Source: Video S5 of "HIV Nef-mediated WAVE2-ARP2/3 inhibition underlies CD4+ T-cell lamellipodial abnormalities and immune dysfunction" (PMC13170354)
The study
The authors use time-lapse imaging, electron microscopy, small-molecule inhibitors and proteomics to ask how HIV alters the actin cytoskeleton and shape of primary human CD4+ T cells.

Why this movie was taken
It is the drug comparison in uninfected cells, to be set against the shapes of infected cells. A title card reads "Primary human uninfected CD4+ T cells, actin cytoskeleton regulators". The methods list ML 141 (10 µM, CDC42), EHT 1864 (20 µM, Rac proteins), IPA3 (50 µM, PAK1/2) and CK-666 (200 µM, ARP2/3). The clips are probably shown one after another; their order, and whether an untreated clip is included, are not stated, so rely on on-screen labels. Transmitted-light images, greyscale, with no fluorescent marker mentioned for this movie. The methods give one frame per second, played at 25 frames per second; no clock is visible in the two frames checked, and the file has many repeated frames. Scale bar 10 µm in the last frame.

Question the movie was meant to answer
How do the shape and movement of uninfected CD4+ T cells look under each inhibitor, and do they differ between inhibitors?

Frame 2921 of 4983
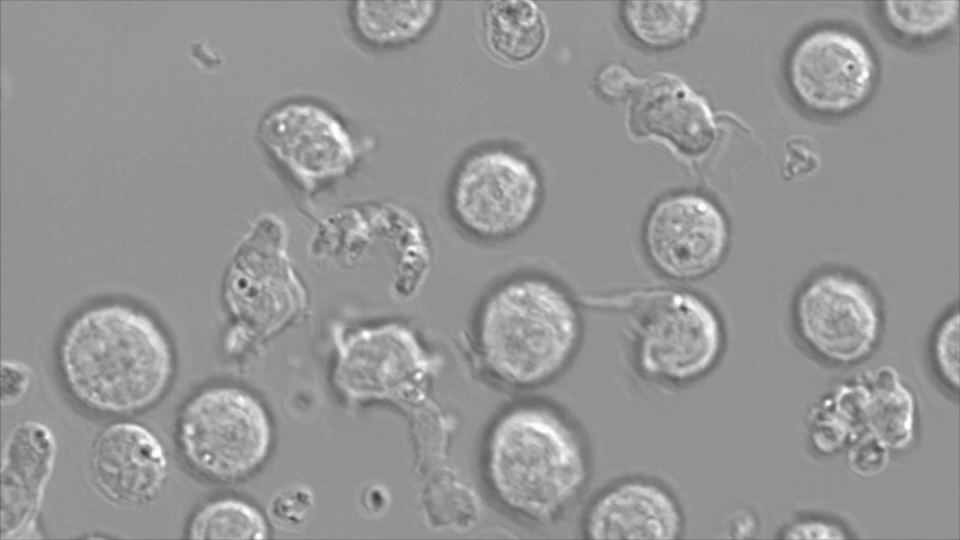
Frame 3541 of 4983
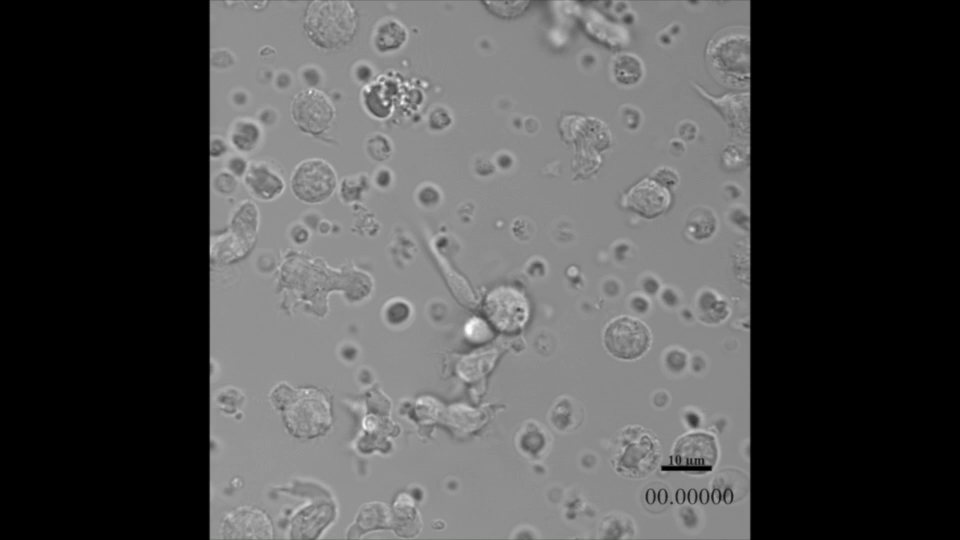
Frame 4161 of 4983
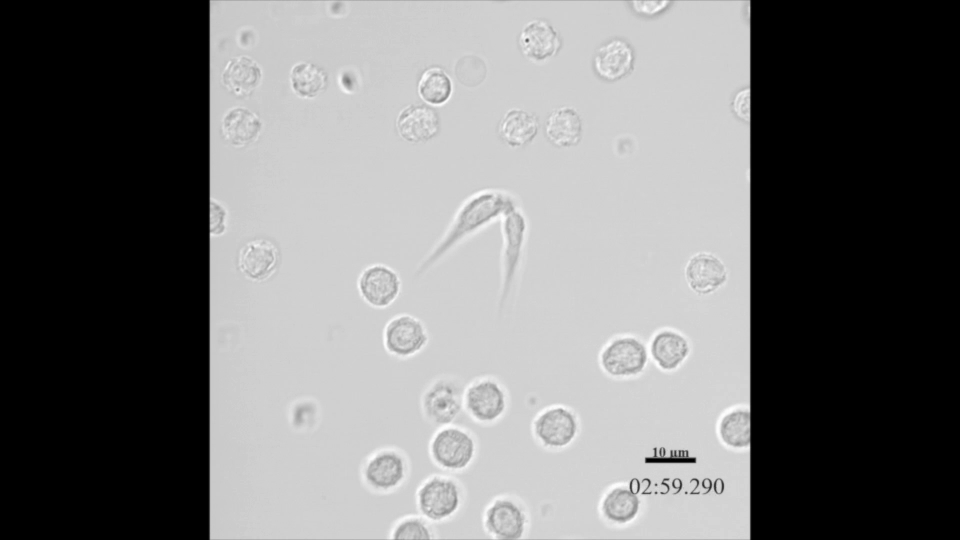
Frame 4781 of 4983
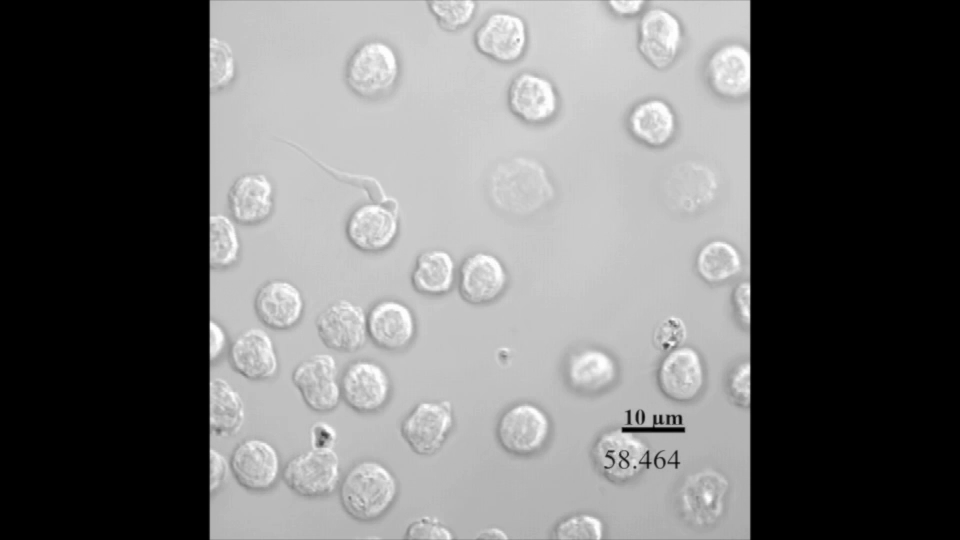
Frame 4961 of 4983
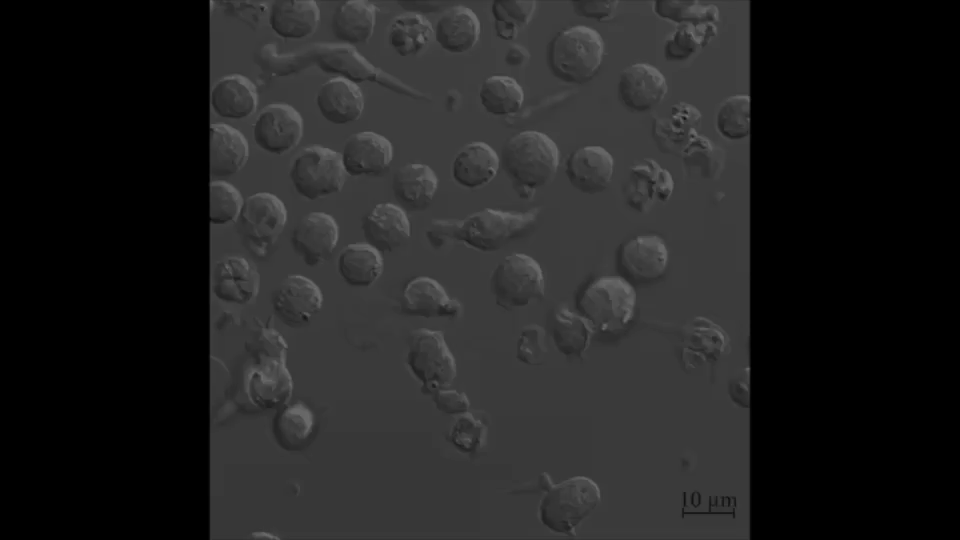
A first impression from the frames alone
A terminal knob grows into the round cell body while the horn stays extended. Seen: a small round knob at the blunt end swells from about 3 to nearly 7 µm, the middle thins, the total length falls from about 34 to 28 µm, and the tail persists and then hooks. A typical bleb inflates and retracts; this one seems to take up much of the cell's contents and stay. Inference: a bleb may become the new cell body, so the authors' blebbing and rhino forms could be linked states of one polarised cell. Myosin pressure with a tail that cannot retract is the simplest cause, but a round neighbour moving into contact must be excluded.

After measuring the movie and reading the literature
One spindle T cell balls up at one end
In one drug-treated T cell, a small knob at the blunt end fills over a few minutes with most of the cell's apparent volume and stays for the rest of the clip, leaving the pointed horn as a thin stalk; another movie of the same study is already captioned as a transition between the blebbing and horned forms.

One T cell under the Arp2/3 inhibitor CK-666 starts as a spindle with a long point at one end and a small knob at the other. The knob swells into a round body and the old middle shrinks to a neck. This was seen in full in 1 of 17 sampled Rhino clips, with one possible partial repeat. Three things are untested: nuclear passage, myosin, and dependence on the drug.

The observation itself holds. The clip is uncut, the knob belongs to the cell from the start, and the approaching round neighbour stays separate. The share of apparent volume in the end 8 µm rose from 0.17-0.19 to 0.69, and from 0.14-0.22 to 0.69-0.82 by frame 4366 when the edge settings were varied. A stable horned cell, measured the same way, did not change (0.59-0.61 at the loosest setting). Neighbours kept their size.

Some measurements count against a stronger claim. A focus shift falls on the steepest step. Total volume varies widely with edge setting, so conservation is not proven. The reported shortening is unreliable.

The simplest account is that an elongated cell rounds up into its blunt lobe while the horn fails to retract. The end shape matches dyed infected cells in Video S3, with nucleus and mitochondria in the ball, and the cartoon in Fig. 3A. That the contents moved in the same way here is inferred. Calling the knob a leading-edge bleb conflicts with the authors' polarity, in which the horn is the front; dark granules near the knob would fit a uropod but do not show one. The growth is also slower and more lasting than blebs in Arp3-depleted T cells.

The idea that the two forms are linked is the authors' own. Video S4 is captioned as a transition, and its infected cell goes the opposite way, from ball with extension to swollen middle with small knob. The text, legends and Figs 1-3 do not describe or plot a knob filling. Flow of cytoplasm into a growing bleb is known from germ cells.

What remains is small: one measured CK-666 example of a cell reaching the ball-plus-stalk shape by emptying away from its horn. No equivalent was seen in sampled untreated cells, but they were not tracked. Nuclear and uropod dyes in CK-666-treated cells would show which end is the front and what enters the knob.

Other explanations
(1) A pressure-driven leading-edge bleb becomes the body, linking the authors' two forms in this cell: about 0.2. For: smooth round cap and neck, loss behind it. Against: the paper calls the horn the leading edge, which puts this knob at the other end; dark granules at its base at 4231-4267 and the short end knobs of normal cells in S1 would fit a uropod, though neither is proof. Its slow, lasting growth differs from 19 s expansion and 32 s retraction in Arp3-knockdown T cells. Polarity was not tested here. 
(2) Focus or tilt as main cause: about 0.12. It contributes at 4312-4330. Against: share keeps rising after that, neighbours keep their size. 
(3) A second round cell in contact: about 0.03. Against: continuity, separately tracked neighbour, total volume of about one cell. 
(4) Early death: about 0.05. No fragmentation up to 4447, but the clip ends there.

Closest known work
Nearest: PMC13170354 (source, opened). Same drug and cells; caption and clip of a transition in an infected cell, and the ball-plus-horn end state in Figs 3A and S3. Left as new: only the CK-666 example running into the ball-plus-stalk state, with a measured shift of apparent volume in one cell. 
PMC7028084 (opened, passages): Arp3-knockdown T cells make about five short-lived leading-edge blebs; here one slow lasting lobe opposite a horn. 
PMC6391022 (opened, passages): germ-cell blebs fill by flow from the body at constant cell volume; same principle, different cell, no horn. 
PMC6805013 (opened, passages): WAVE-null neutrophil-like cells make finger-like protrusions, ARP2-null did not, and confined cells use processive blebs; no body transfer in the passages read. 
PMC2808253 (opened, passages): nocodazole-treated T cells lose a stable uropod and move by blebs; different drug. 
PMC4522647 (abstract only, not opened): one very large leader bleb in confined cancer cells.

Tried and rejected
A global threshold missed the early knob and was replaced by a local-variance profile. Tracking of the fixed smear was lost after about 4375, so late absolute motion is not used. The first reader's total shortening was not kept. Tail anchoring as the cause was not kept: the tail swings and hooks while the ball persists. Of the other Rhino clips, 3934-4015 shows the ball and stalk already formed and 4600-4744 a stable horned body. In untreated S1, short-tailed migrating cells and no horned cell emptying were seen in the frames sampled, but cells move between sampled frames and were not tracked, so this is not a true negative. Six literature searches found no report of this exact event among open papers.

